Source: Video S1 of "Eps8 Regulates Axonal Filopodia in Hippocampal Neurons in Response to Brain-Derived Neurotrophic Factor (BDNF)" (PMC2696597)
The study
The authors use cultured hippocampal neurons, mouse genetics and biochemistry to ask what Eps8, a protein already known to cap actin filament barbed ends and cross-link filaments, does in neurons, and whether the neurotrophic factor BDNF acts on it.

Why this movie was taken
It compares live axons of neurons with and without Eps8. Top panel, labelled "eps8 WT": wild-type mouse neurons. Bottom panel, labelled "eps8 -/-": neurons from eps8 null mice. Both are from E18 mice, 3 days in vitro, grown on poly-L-lysine-coated glass with a glial cell layer in the dish. It is transmitted light (stills are called phase-contrast in the paper), with no fluorescent marker. The long processes are axonal shafts; the fine side protrusions are axonal filopodia. Insets (top left for WT, bottom right for null) magnify a detail; white boxes in the first frame appear to mark the magnified areas. One frame every 5 s, about 4 min in total; no clock is printed. The caption gives a 10 µm bar, but none is evident in the first and last frames.

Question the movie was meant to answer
Does the absence of Eps8 affect the number, length or behaviour of filopodia along the axon, or not?

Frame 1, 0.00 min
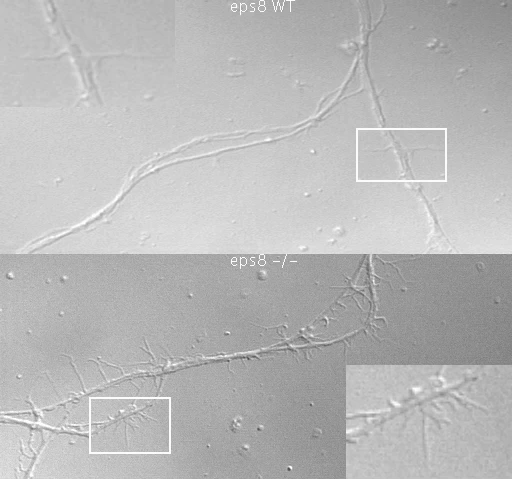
Hippocampal axons three days in culture are still wiring up. Each shaft, a microtubule bundle wrapped in a thin actin-rich cortex, can push out filopodia: fingers of parallel actin filaments that lengthen by adding subunits at barbed ends under the tip membrane, and shorten when retrograde flow and disassembly win. In developing neurons such filopodia sample the surroundings, and some become collateral branches or early contacts. Eps8 could act either way here: capping barbed ends should restrain elongation, whereas cross-linking could help bundle filaments into a filopodium. Comparing axons with and without it tests which role matters along the shaft.

At the start, the wild-type axons are mostly smooth, running as fasciculated shafts with few side protrusions; the magnified stretch has two long, thin filopodia leaving opposite sides. The eps8-null axons carry many more, some straight, others bent or forked, often clustered, and in the magnified segment several leave one short length of shaft. This fits a loss of restraint on filopodium formation, but one field per genotype cannot establish it, and some longer, forked processes may be young branches or fine neurites. A still image also cannot separate faster initiation from longer persistence; the coming minutes can show turnover.

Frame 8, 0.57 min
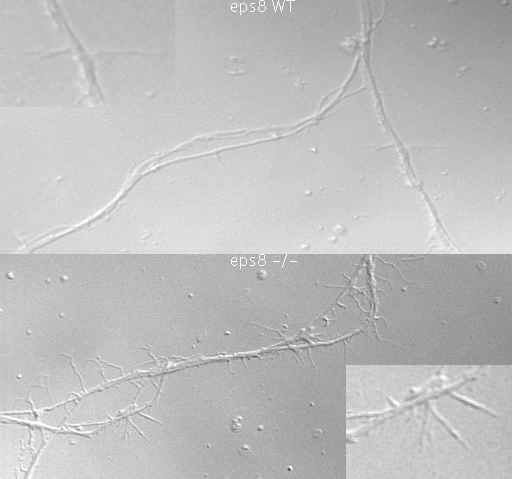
The eps8-null axon turns over its filopodia within half a minute. In the magnified segment, one straight filopodium lengthens from the first frames on and roughly doubles by the end. The one nearest the bend, already fairly long at the start, first draws back to a shorter, frayed process by about 0.3 min, then extends past its starting length as a thicker, straight one. Their long neighbour meanwhile shortens and fades. Near the bend farther along the shaft, another thin filopodium reaches outward. Barbed-end actin assembly at the tips probably drives this growth, with retrograde flow and disassembly shortening the others, although pivoting or a change of focus could exaggerate either. A filopodium that retracts and regrows suggests the balance can flip without its base being lost. Filopodia can still become long and straight without Eps8, so its bundling activity is not indispensable here; other cross-linkers such as fascin may suffice.

The wild-type axon keeps its two opposed filopodia at similar length, and one fine filopodium extends from the fasciculated shaft. Wild-type axons can thus make filopodia too, just fewer in this field. The null axon's greater activity fits lost capping, but its larger starting population alone would supply more events to see.

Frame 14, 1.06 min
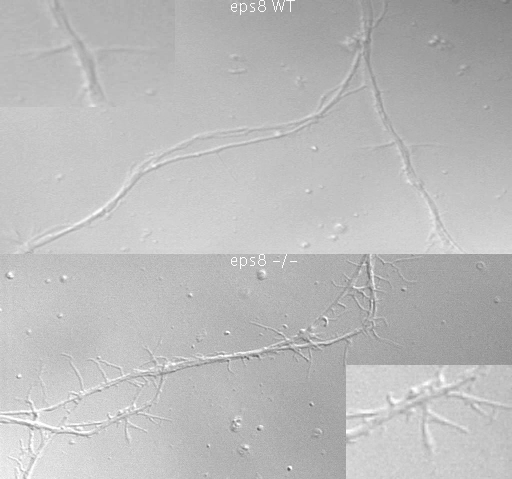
The eps8-null axon keeps remodelling filopodia that are already out, rather than simply adding more. In the magnified cluster, the filopodium nearest the bend pushes its tip farther out and gains a short side prong about midway through the interval. Its neighbour swings toward it and shortens, while the fine filopodia beside them come together into one thicker process, probably by lateral contact and zippering. The prong could be a splayed actin bundle, a newly nucleated branch or a neighbour coming unstuck. Splaying would fit weaker cross-linking without Eps8, but this contrast cannot show filaments. Elsewhere a filopodium under the shaft lengthens, while one near the upper bend retracts, so loss of Eps8 does not lock filopodia into growth.

The wild-type axon is not static either: the filopodium on its fasciculated shaft lengthens faintly, a fan of fine ones appears near the far end, and the opposed pair changes only slightly. Both genotypes turn filopodia over; the clearer difference remains how many they carry.

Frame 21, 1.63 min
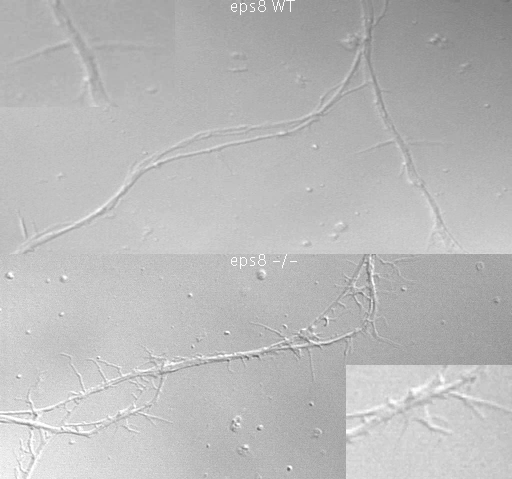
The eps8-null axon folds one long filopodium against its neighbour. In the magnified segment, the thick downward filopodium swings sideways over about 15 s and comes to lie beside the adjacent one. From about 1.31 min its base no longer visibly reaches the shaft: it ends in a free tail, joined partway along the neighbour, so that the pair looks like a forked process. The base may have lifted out of focus or thinned to a fine tether, while lateral adhesion held the two together. The part still visible shortens little after the swing, so this is contact more than retraction. Forks can therefore arise here by contact between filopodia, not only by branching or splaying. A fine new filopodium appears beside the vacated site. Under the main shaft, the straight filopodium lengthens slightly and firms up, while the oblique neighbour touching it curls and withdraws, so loss and growth run side by side.

The wild-type axon also elongates: one of the opposed pair pushes its tip outward, and at the far end the fan gives way to a stouter, straight filopodium with a fine companion, perhaps by bundling together. Eps8 clearly does not abolish extension. The null axon's surplus persists, but initiation and lifetime still need counting.

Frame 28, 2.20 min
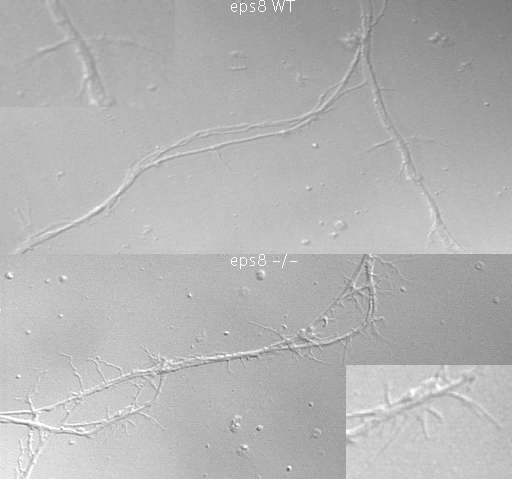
The eps8-null axon swings a stiff filopodium about a bend near its base. Under the main shaft, a short basal piece at first stays perpendicular while the longer outer part tilts from upright to a shallow angle over about 20 s, straight and with little change in total length. The outer bundle thus stays mechanically coherent without Eps8, and the weak point is a hinge close to the shaft. Local buckling, a force on the outer part, or contact with a neighbour near the hinge could all do this; the movie does not show which.

In the magnified segment, the forked process resolves into two separate, shorter filopodia. This supports the earlier reading that the fork came from contact, and suggests the adhesion is reversible. Meanwhile, the fine filopodium beside it lengthens to several times its starting length. On the opposite side of the shaft, a stub present since the start grows into a filopodium within about 20 s, so growth here restarts from an existing site rather than a bare stretch. The large fork nearby becomes a single curved process.

The wild-type axon shortens one of its opposed filopodia while the other bends and persists. At the far end, the stout filopodium gives way to finer ones, perhaps by unbundling. Bundle remodelling is thus not peculiar to Eps8 loss; abundance remains the clearer difference.

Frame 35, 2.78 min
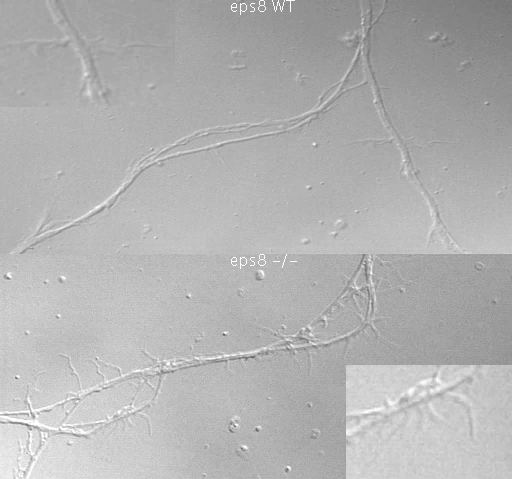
The eps8-null axon swings the stiff filopodium under its main shaft back to nearly perpendicular within about 25 s, still straight and similarly long, and the bend near its base straightens out. This reversal makes a steady one-way cortical flow less likely; fluctuating forces near the base, or release of a tip adhesion, would fit better.

In the magnified segment, the filopodium that had regrown on the opposite side bends, curls into a loop within about 10 s and collapses back to a stub. Compression by retrograde pulling against a held tip could buckle it, as could a weak bundle. Meanwhile, the long curved filopodium swings downward with its bend sharpened, and short fine ones beneath the shaft multiply briefly, then shorten or fade. The long fine filopodium there stays out, though it dims at times. Some of the null axon's growth is therefore short-lived, but not all.

The wild-type axon draws one of its opposed filopodia back to a stub by about 2.45 min, then shows it long again within about 20 s at a new angle; the part beyond the stub reappears first, so some of that loss was probably the process lifting out of focus. Its partner straightens and gains a short fine companion near its base. Fine filopodia at the far end gather into one stouter process. Pivoting, growth and coalescence thus occur in both genotypes; abundance still separates these two fields.

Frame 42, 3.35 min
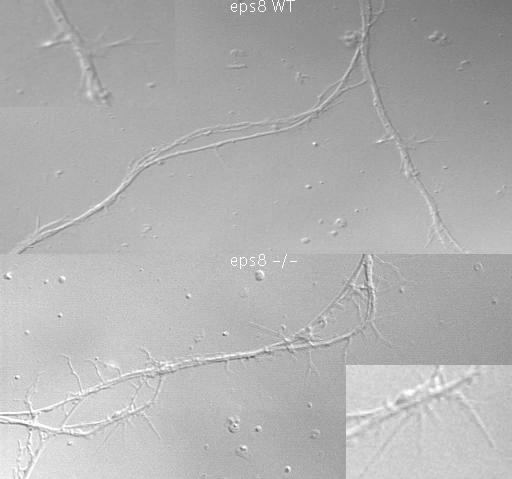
The eps8-null axon makes a fork by growing one. Under the main shaft, the swinging filopodium is single at first, then from about 3.02 min a thin side process leaves its middle and lengthens until the two arms form a Y. No neighbour is seen arriving, so this fork probably arose by splaying of the actin bundle or by new assembly from its side, unlike the earlier one made by contact.

In the magnified segment, a filopodium at mid-cluster lengthens straight outward until about 3.27 min and then dims for one frame without losing its position. The long fine filopodium beside it was already nearly this long; it becomes straighter and clearer more than it grows. Tip assembly outrunning retrograde flow probably drives the growth at mid-cluster, and neighbours behaving differently suggests each filopodium is controlled locally. The long curved filopodium swings outward and straightens over about 20 s, so its earlier bend was reversible, through elastic recoil, tip tension or both. That makes a generally weak bundle less likely without Eps8.

The wild-type axon retracts one of its opposed filopodia: it bows, then draws in to a short, thicker stub, probably as actin and membrane pull back together. Its partner stays long, with fine companions near its base. At the far end, the stout process swings toward the shaft, leaving a thin upright filopodium. Wild-type filopodia therefore also turn over quickly; the null axon still carries more.

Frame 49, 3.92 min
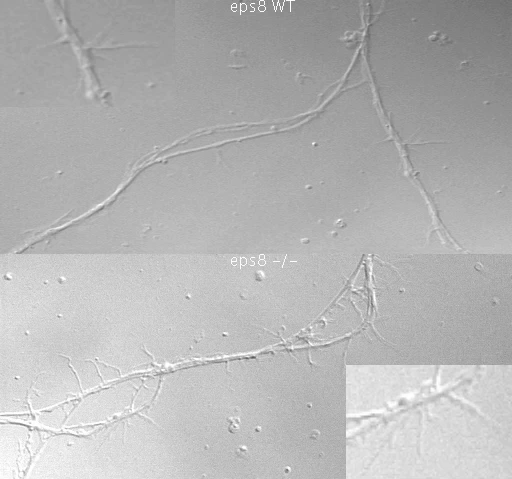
The eps8-null axon ends this stretch by closing a fork and then pulling the filopodium in. Under the main shaft, the two arms of the Y draw together and merge into one thick, straight process by 3.76 min, as zippering would do. It then shortens by roughly half within about 10 s to a hooked process, probably as retrograde flow and disassembly outpace tip assembly.

In the magnified segment, the two straight filopodia mostly hold. The one at mid-cluster keeps its length and becomes more distinct. The long fine one keeps its tip and outer half in place, but from about 3.68 min the part nearest the shaft kinks and fades. A tip-first retraction would look different, so its base has probably lifted, thinned or come loose. Elsewhere in that cluster short fine filopodia appear. The stiff filopodium near the bend swings toward the shaft and curves in the last 10 s or so.

The wild-type axon keeps one long filopodium that straightens; one fine strand beside its base disappears into it, perhaps by zippering, while others persist or newly appear nearby. Its opposed stub thins. At the far end, the thin upright filopodium tips over and by 3.84 min lies low along the shaft, so it pivots rather than simply vanishing, and a short new one shows on the other side.

Filopodia of both genotypes therefore grow, pivot and retract on similar timescales, while the null axon carries more throughout. This fits Eps8 restraining filopodium formation, probably through capping, but measuring initiation, lifetime and length needs counts across many axons.

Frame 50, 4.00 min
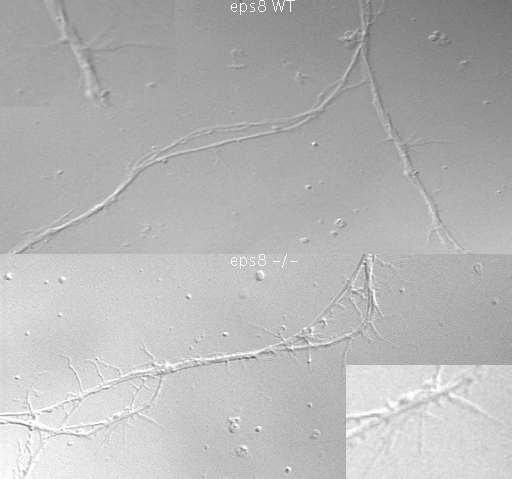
In these last 5 s, individual filopodia of both genotypes adjust, while their overall numbers barely change. On the eps8-null axon, the filopodium near the bend in the magnified segment straightens and reaches slightly farther, so its late curving was again reversible. The hooked filopodium under the main shaft also straightens, leaving a small dense tip with a faint thread beyond it. The hook may have relaxed as tension changed, with membrane or actin gathering at the tip, or simply tilted out of focus.

The wild-type axon's long filopodium appears slightly longer and gently curved, which would fit tip assembly. Faint tips resolve better in this final frame in both panels, so part of the apparent lengthening may be visibility rather than growth.

The null axon thus ends with more filopodia, but filopodia move and bend in both fields. This still points to Eps8 limiting filopodium number more than enabling their motility, though one field each cannot settle it.

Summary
Axonal filopodia are actin bundles that lengthen when barbed-end assembly beneath the tip membrane outruns retrograde flow, and shorten when it does not. Eps8 could restrain them by capping barbed ends or support them by cross-linking filaments. At 0.00 min the wild-type axons carry few filopodia, while the eps8-null axons carry many, often clustered. By 1.06 min null filopodia have lengthened, shortened and changed partners. By 1.63 min one had folded against its neighbour, and by 2.20 min the resulting fork had separated, probably through reversible adhesion. A straight null filopodium tilted about a bend near its base by 2.20 min and swung back by 2.78 min; meanwhile another, regrown from a stub, looped and collapsed. By 3.35 min the swinging filopodium had grown a side arm and become a Y; the arms merged by 3.76 min and the process then shortened by about half within 10 s. Two long fine null filopodia stayed out through the last half minute. Wild-type filopodia also grew, bent and pivoted, and one of the opposed pair retracted to a stub between 2.78 and 3.35 min. At 4.00 min the null axon still carried more.

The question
The movie answers partly. Number differs clearly between these fields: at eight times from 0.00 to 4.00 min, about 18 to 23 processes stood out from the main null shaft, against 1 to 7 from a similar displayed length of the wild-type fascicle, so the excess is not a passing burst. That rough count includes possible young branches and assumes equal magnification. Length shows no obvious difference: the wild-type opposed pair is long, and null filopodia range from stubs to long processes, but no scale bar is evident to compare the panels. Behaviour looks similar in kind, since both genotypes extend, pivot and retract, although the null axon offers more events to see. This fits Eps8 limiting filopodium number, probably by capping, without being required for elongation or motility. In sensory (DRG) neurons, Eps8 knockdown also raised axonal filopodium density, by 48% (PMC4529215). One field per genotype cannot establish cause, and initiation rate, lifetime and length were not counted.

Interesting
1. Several bent processes on the upper side of the null main shaft keep nearly the same shape from 0.00 to 4.00 min, while straight filopodia nearby turn over. They may be young branches stabilised by microtubules. I am fairly sure of the persistence, unsure of the cause. Live tubulin or EB3 imaging with an actin probe would test it.

2. The magnified null segment keeps issuing filopodia from one short stretch, even as some individuals are replaced (1.06 to 4.00 min), and one stub retracts, regrows and collapses at a fixed site. Local actin-nucleation patches could do this. Confidence is moderate, because the magnified area was chosen. Mapping birth sites over longer movies, with actin and Arp2/3 or formin markers, would test it.

3. Null forks seem to arise in two ways: by one filopodium folding against another and later separating (1.06 to 2.20 min), and by a side arm growing from a single filopodium and merging back (3.02 to 3.76 min). The shapes are clear; adhesion, splaying and zippering are inferred. Sparse membrane labelling with an actin probe would separate touching filopodia from split bundles and true branches.

